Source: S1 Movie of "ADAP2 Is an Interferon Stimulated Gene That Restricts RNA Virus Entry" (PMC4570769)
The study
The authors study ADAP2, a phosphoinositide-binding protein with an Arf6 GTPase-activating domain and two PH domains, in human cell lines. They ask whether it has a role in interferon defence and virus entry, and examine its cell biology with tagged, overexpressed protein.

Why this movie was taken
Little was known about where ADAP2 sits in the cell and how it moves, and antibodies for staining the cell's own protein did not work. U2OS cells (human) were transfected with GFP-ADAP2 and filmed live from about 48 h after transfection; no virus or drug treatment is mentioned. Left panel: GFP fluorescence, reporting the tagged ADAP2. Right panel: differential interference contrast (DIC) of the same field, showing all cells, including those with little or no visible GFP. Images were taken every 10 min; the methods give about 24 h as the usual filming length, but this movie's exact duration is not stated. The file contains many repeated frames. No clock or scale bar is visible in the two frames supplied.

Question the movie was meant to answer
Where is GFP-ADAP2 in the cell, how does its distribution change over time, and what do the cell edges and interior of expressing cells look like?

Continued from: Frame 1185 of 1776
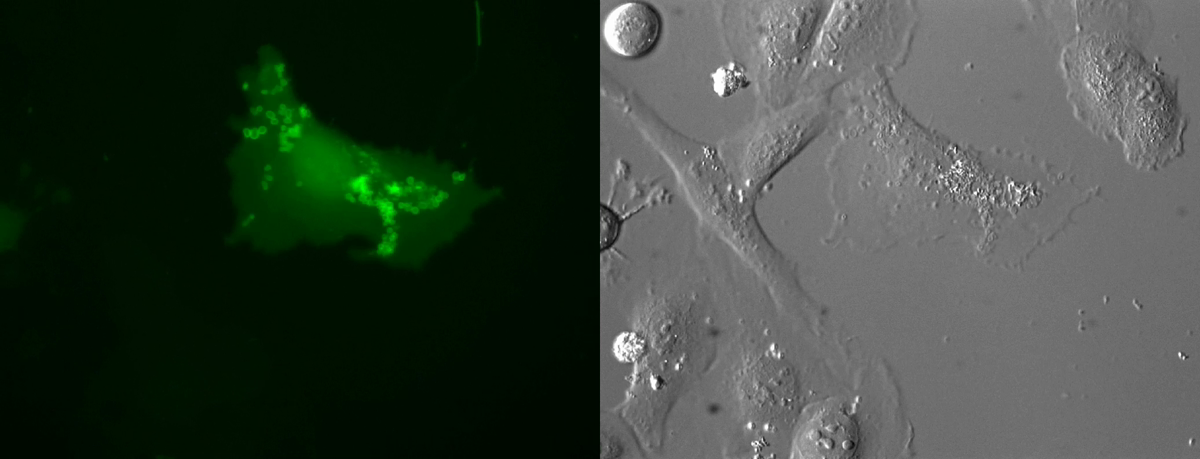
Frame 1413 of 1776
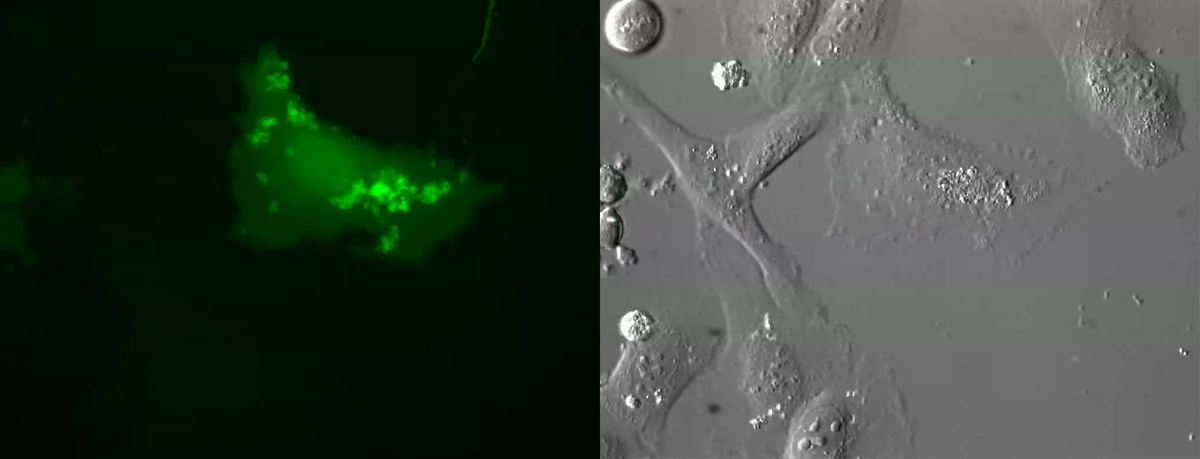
The GFP-ADAP2 vesicles continue to collect around the nucleus. The paired rings at the former arm base first line up as a chain with those farther in, then the chain shortens from its outer end and packs into a cluster beside the perinuclear band. This ordered sequence supports inward transport along a shared track, probably by dynein. The stalk thins and parts from the band, leaving a knot at the notched margin, perhaps held there by local actin or a separate track.

The low-GFP cell at the field boundary loses its visible retraction fibres, then two touching bodies with small outer blebs replace the single sphere. Its GFP haze also splits in two, so division, and hence mitotic rounding, is likely, although fragmentation is not excluded.

In the upper-corner sphere, the granular interior reorganises into a band across the middle. This is probably a metaphase plate, so the cell is more likely held in a slow mitosis than dying, although without a DNA marker it could be a band of organelles.

The arm's thread bends, and the end of its bright segment creeps toward the cell, suggesting a slackening tether along which labelled membrane can spread.

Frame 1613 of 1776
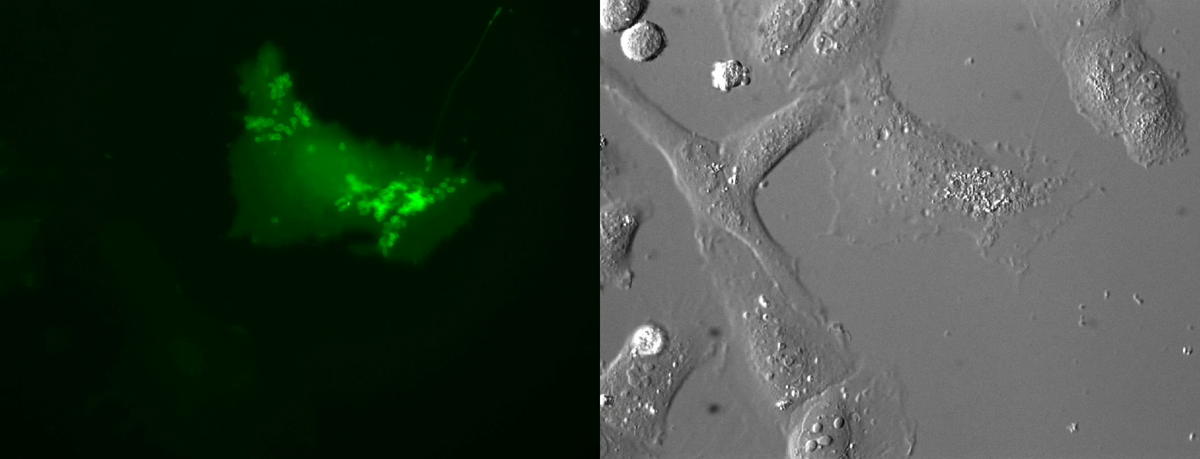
The GFP-ADAP2 vesicles keep sorting into two territories, on either side of the nucleus. In the upper anchored corner, scattered rings draw together at its base, leaving the tip sparsely labelled. On the other side, the knot at the notched margin reconnects with the perinuclear band as a stalk, so their separation was reversible. This fits loose tethering with bidirectional, motor-driven transport better than permanent capture. A few small bodies still lie near the margins, but their origin is not visible.

The thread from the lost arm changes along its length: the bright far segment dims just as the faint stretch next to the cell brightens several-fold, so the whole thread becomes visible up to the margin, where small bright bodies sit. Opposite changes at the two ends are better explained by labelled membrane or cytoplasm spreading along a continuous tether than by focus alone.

The upper-corner sphere finally divides. Its mid-band gives way to two separated granular groups, as in anaphase; one image later it is a blebbing cluster, then two round, touching cells. Prolonged mitosis therefore explains its long rounding. At the opposite boundary, the blebbed pair becomes two flattening cells with adhesive processes, which confirms division over fragmentation there.

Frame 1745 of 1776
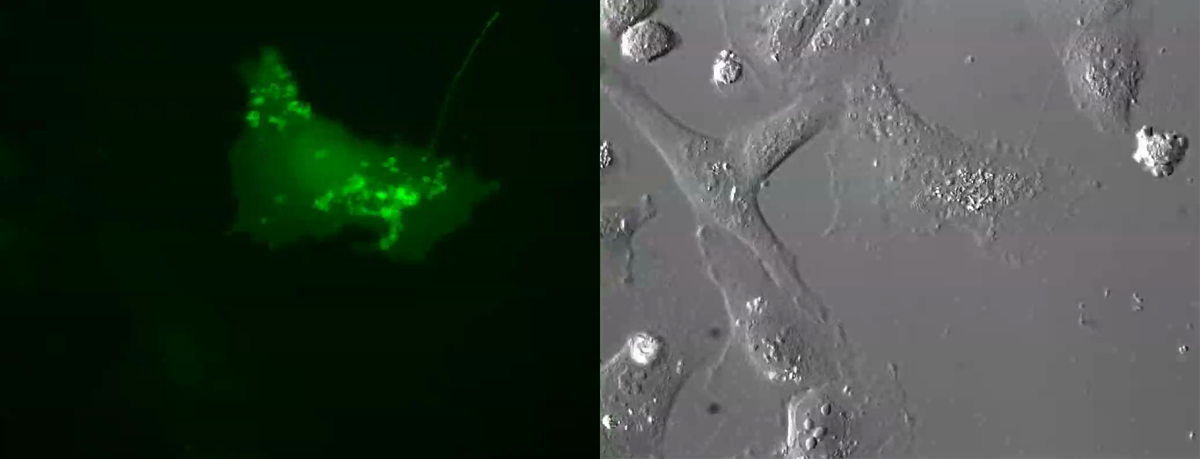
One of the two daughter cells from the first division abruptly loses its adhesion to the substrate and collapses. After staying flat beside its sister, it becomes a compact, heavily blebbed body between two neighbouring images, joined to the sister by taut retraction fibres; it then compacts further and its fibres mostly disappear. Cortical actomyosin contraction is probably driving the blebs, and apoptosis is more likely than mitotic rounding, which gave a smooth sphere in its parent. Its low GFP means this is not evidence of ADAP2 toxicity.

In the expressing cell, the GFP-ADAP2 vesicles reverse direction in the upper anchored corner, spreading from its base back toward the tip. The perinuclear band also loosens into smaller groups while its stalk persists, again supporting bidirectional transport and loose tethering. The thread from the lost arm brightens along its whole length, so it remains continuous with the cell; added label or a change of focus could each account for this.

One of the newly divided upper-corner cells becomes elongated and rougher, probably starting to re-spread.

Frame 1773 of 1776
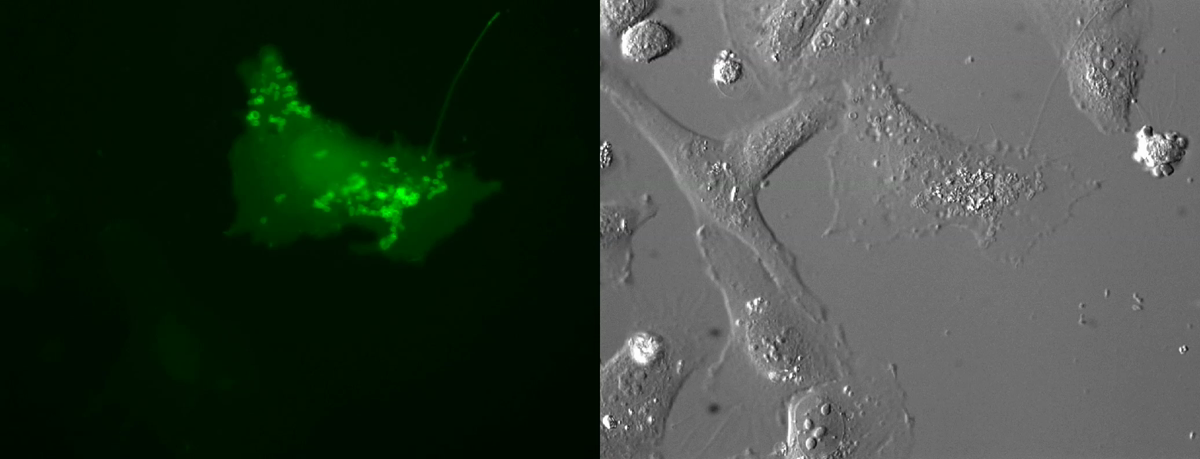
The cells show no change over this interval because it repeats a single time point: vesicles, margins and neighbours keep their positions. It does not mean vesicle traffic has stopped. Finer detail now shows that many GFP-ADAP2 vesicles are still separate rings, both in the upper anchored corner and beside the nucleus, with vesicles in DIC at matching sites. The movie therefore ends with the tagged protein on vesicle membranes plus a diffuse pool, and with loose, reversible clustering favoured over wholesale fusion. Without endosome or fluid markers, vesicle identity and origin remain open here.

The expressing cell remains thinly spread, with fine spikes at its margin. A faint DIC line follows the labelled thread from the lost arm, supporting a real membrane tether. The collapsed daughter keeps distinct round blebs, still fitting apoptosis. The low-GFP cell near the lower boundary no longer shows the large vacuoles seen beside its nucleus earlier; the oval bodies inside its nuclear outline are nucleoli. Its vacuolation was therefore transient.

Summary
ADAP2 is known to bind phosphoinositides and switch off Arf6, which controls actin and membrane traffic at the cell edge. The file holds only 54 distinct images, each repeated about 33 times. At the stated 10 min interval it spans about 8.8 h, not 24 h; with no clock these times are nominal (another movie of the study, captioned 10 min, carries a clock advancing 7 min per image).

In the expressing U2OS cell, GFP-ADAP2 starts as a diffuse pool plus bright central bodies (frame 1). By frame 193 (about 1 h) it outlines vesicle membranes as rings. Labelled vesicles first appear near margins, many move toward the nucleus, and they gather into clusters by frames 393–525 (about 2–2.7 h). The measured area of labelled vesicles roughly triples by frame 655, while total GFP rises only about a tenth, so label accumulates on vesicles; better focus may add to this. Clusters then open, rejoin and sometimes spread outward until the end, favouring loose tethering and bidirectional motor transport over wholesale fusion. The cell loses about a fifth of its spread area in the first 2.5 h, then stays put. Its thin arm collapses just before frame 985 (about 5 h), leaving a labelled thread.

Low-GFP neighbours round up and divide (by frames 556, 1414 and 1513; about 2.8, 7.2 and 7.7 h); one daughter collapses by frame 1711, probably dying.

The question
The movie answers partly. It clearly places GFP-ADAP2 in a diffuse pool and on the limiting membranes of vesicles, many matching DIC vesicles (frames 193, 621, 1185, 1773). The distribution is dynamic: labelled bodies appear peripherally and the mean depth of labelled vesicles from the edge then grows (94–1150), but clusters reverse (689, 1745), so inward transport is a tendency, not a rule. The edge shows spikes and local retraction, without clearly resolved ruffles; the interior is rich in vesicles.

This movie alone leaves vesicle identity, uptake and fusion open. In companion movies of the study, GFP-ADAP2 overlaps mRFP-EEA1 no more than chance, arguing against EEA1 early endosomes for most of them, whereas much of it coincides with mRFP-LAMP1, especially in central clusters; crowding or bleed-through could inflate that. One well-resolved overexpressing cell cannot show that ADAP2 causes these features: low-GFP neighbours also contain granules, and one transiently forms large vacuoles (821).

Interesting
Slow divisions in some low-GFP cells: from rounding to two daughters takes about 160 min in the first cell (28–556), 270 min in the corner cell (622–1513) and 110 min in the boundary cell (1051–1414), at the nominal interval. Control U2OS cells took about 80 min in one study [PMC4171625], so the corner cell is clearly slow, the first moderately and the third hardly. Imaging light prolongs mitosis in RPE1 cells [PMC10620154]; transfection stress or checkpoint delay could also explain it. Compare untransfected, unilluminated cells, using labelled histone and a checkpoint inhibitor.

A lasting vesicle stalk: labelled vesicles occupy the same notched margin from frame 61 to 1773, despite a break in the stalk above them near 1413. A stable microtubule bundle or actin anchor could guide them. In HeLa cells overexpressed ADAP2 binds and stabilises microtubules [PMC3527619], so overexpression itself might favour such tracks. I am confident of the fixed site, but unsure of the mechanism. Co-image tubulin and actin, then apply nocodazole or latrunculin.

A persistent thread: a continuous GFP-ADAP2-labelled thread replaces the arm at frame 985 and lasts to the end. Its bright far segment dims as the near stretch brightens (1546–1579), suggesting label spreads along it. It is probably a membrane tether or retraction fibre; whether ADAP2 is enriched there is uncertain. Compare it with a plain membrane marker and a PH-domain mutant.

